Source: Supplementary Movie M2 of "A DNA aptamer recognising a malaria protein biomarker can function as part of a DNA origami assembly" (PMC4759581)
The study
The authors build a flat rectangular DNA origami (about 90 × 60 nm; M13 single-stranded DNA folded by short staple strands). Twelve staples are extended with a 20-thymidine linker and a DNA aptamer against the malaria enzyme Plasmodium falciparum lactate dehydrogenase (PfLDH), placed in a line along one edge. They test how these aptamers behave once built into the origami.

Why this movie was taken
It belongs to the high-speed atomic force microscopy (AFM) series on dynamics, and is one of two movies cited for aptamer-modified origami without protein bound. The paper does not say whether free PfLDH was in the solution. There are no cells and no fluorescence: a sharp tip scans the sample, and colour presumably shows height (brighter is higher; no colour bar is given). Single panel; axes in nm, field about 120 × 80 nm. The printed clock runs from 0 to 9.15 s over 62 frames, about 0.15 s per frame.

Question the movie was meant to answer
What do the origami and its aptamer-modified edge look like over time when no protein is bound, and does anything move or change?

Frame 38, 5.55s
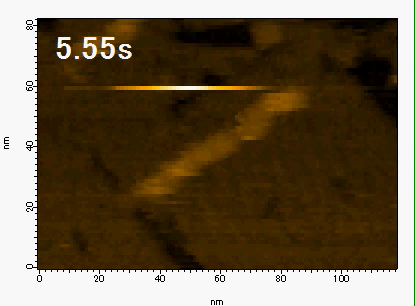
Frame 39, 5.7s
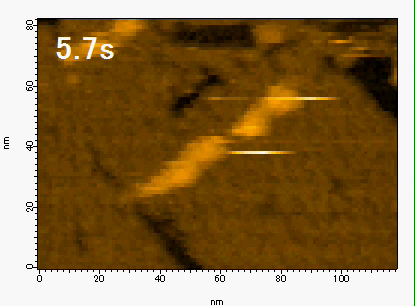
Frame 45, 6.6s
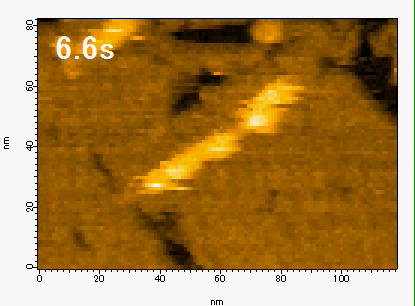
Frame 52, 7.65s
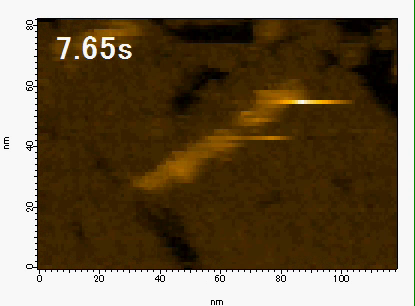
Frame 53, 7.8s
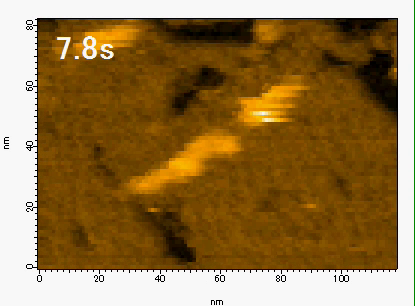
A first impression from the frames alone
After about 5.7 to 6.5 s the ridge changes from one straight line into two offset segments. Seen: from 0.6 s to about 5.55 s the ridge is nearly straight, with only brief waists. After the break opens at 5.7 s the outer segment becomes steeper than the inner one and shifts toward the strip by about 2 nm. The inner mound often hooks the other way (6.45, 7.8, 9 s). The ridge rejoins briefly but the straight form does not clearly return. Seam and main gaps barely move, so whole-tile drift does not explain it. Inference: about half of the aptamers changed their shared resting arrangement together. This looks like a lasting switch superimposed on fast reversible motion. Causes could be release of aptamer-aptamer contacts across the site, tip damage or strand removal, a changed tip shape, or slight movement of the helices beneath.

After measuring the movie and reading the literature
A DNA aptamer row splits and stays split
In one filmed DNA tile, a row of DNA aptamers looks like one continuous ridge for over five seconds, then parts at one spot into two slightly offset pieces that stay mostly apart to the end of the film; the cause was not tested, but neighbouring aptamers letting go of each other, perhaps knocked by the scanning tip, would explain it.

What cannot be tested comes first. This is one parting of one ridge, in a movie without force series, pauses or retrace. Its cause and mechanism are therefore inferences.

What is seen is clear. The aptamers stand in a row along one edge of the tile and appear as a ridge about 60 nm long. At 5.7 s (frame 39) it parts about 36-40 nm along, closes in frame 40 and reopens in frame 41. Relative crest height at the gap is below 0.45 in 22 of 24 frames from 39 on, against 1 of 34 in frames 5-38. That fit needs no alignment, so drift cannot produce it.

After alignment to two holes, the offset between the pieces grows from 0.6 to 2.2 nm. The outer piece moves 0.8 nm toward the strip and the inner broken end bends the other way. The first reader was right about offset and persistence. The outer piece does not become reliably steeper (p=0.24). Some position measures change at frames 33-35, before the break, and a third hole drifted differently from the two used, so the small shifts are less secure than the gap.

A tip-shape change is unlikely. Hole edges and tile roughness do not change, and the strongest before/after differences in the tested regions lie on the ridge. Against that, the upper hole's measured area grew, beginning before the break, and the outer piece became more streaky. A push by the tip remains open: spikes cross the ridge in frame 39, yet earlier spikes left no lasting break. Published work shows tips disrupting even streptavidin-biotin on origami. In Movie M3 one ridge seems to rearrange among scars (by eye only), while another row kept its gap in 8 of 8 frames.

The simplest biology is loss of one contact between neighbours. The paper calls the aptamers partially complementary, about 5 nm apart, and suggests they merge in AFM. Their CTGGG and CCCAG ends could pair between neighbours; that is my inference. Area and outer volume are unchanged, but inner volume fell 7%, within scatter, so losing one strand of twelve is not excluded. 'Half the aptamers switched together' goes beyond the data.

The nearest paper is the source itself, which reports the static clumping. What is left as new is its timing in one row: a modest new case of a known kind.

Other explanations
1. Tip force as the trigger (about 50%; compatible with contact loss). For: scanned every 0.15 s; spikes at frames 38-39, some across the break and outer cluster; the M3 change among scars (by eye); published tip disruption of much stronger bonds (PMC7496922). Against: spikes at frames 8, 11, 17 and 30 left no lasting break. Not testable here.
2. One or two strands removed or lying flat (about 25%). For: the gap is about one position wide; inner volume 7% lower. Against: area and outer volume unchanged, rejoined at frame 40, crest rises beside the gap. Loss of 1 of 12 strands is below the measurement scatter.
3. Tip-shape change (about 10%). For: field drift resumes about frame 38-39; the upper hole's thresholded area grows (86 and 96 to 116 and 112 nm², p<0.0001); root-mean-square ridge width rises (2.54 to 2.83 nm, though offset segments also give this). Against: edge sharpness of both holes (p=0.41, 0.86), lower-hole area (p=0.41) and tile roughness (p=0.11) unchanged; in the before/after map |t|>6 in 2.8% of ridge pixels and 0% of the tested flat tile and upper strip. The upper hole was already growing before the break.
4. Movement of helices or tile beneath (about 8%). The two flanking holes drift together, flat tile unchanged; but the third hole drifts differently and helices under the ridge cannot be seen.
5. Drift or scan distortion making the gap (about 2%): the registration-free fit shows it.

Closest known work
Nearest opened: PMC4759581 (the source paper): same sample, static variable clumping and the same suggested aptamer-aptamer interaction. Left as new: one timed parting of one row, with gap, offset and persistence measured.
PMC7496922 (opened, first part): HS-AFM tip disrupts streptavidin-biotin on origami, dependent on line rate and set point; same class of tip-assisted contact loss, different bond, minutes not seconds.
PMC6315403 (opened, keyword passages): review; the PfLDH aptamer with partially complementary strands locks a box; no row rearrangement in those passages.
PMC6271098 (opened, keyword passages): review of single-molecule AFM on origami, including strand and complex transitions in designed frames.
PMC11475364 (search abstract only): 50 ms HS-AFM, streptavidin dwell times and linkers on origami. PMC3794576 (search abstract only): G-quadruplex association in an origami frame.
Seven searches found no paper showing a row of protruding strands splitting over time.

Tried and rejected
Outer-segment steepening: not supported. Drift as the cause of the gap: break remains without registration. Duplicate frames: none. Tip blunting: no change in edge sharpness or roughness, though upper-hole area grew. Large strand loss: area and outer volume unchanged, on an assumed linearised colour scale. Repeat in M3: coarse pixels and 1 s frames; the measured row kept its gap in 8 of 8 frames. Not run: measurement of the M3 ridge in frames 1-8, viewing M6, viewing Fig. S16 (call limit).

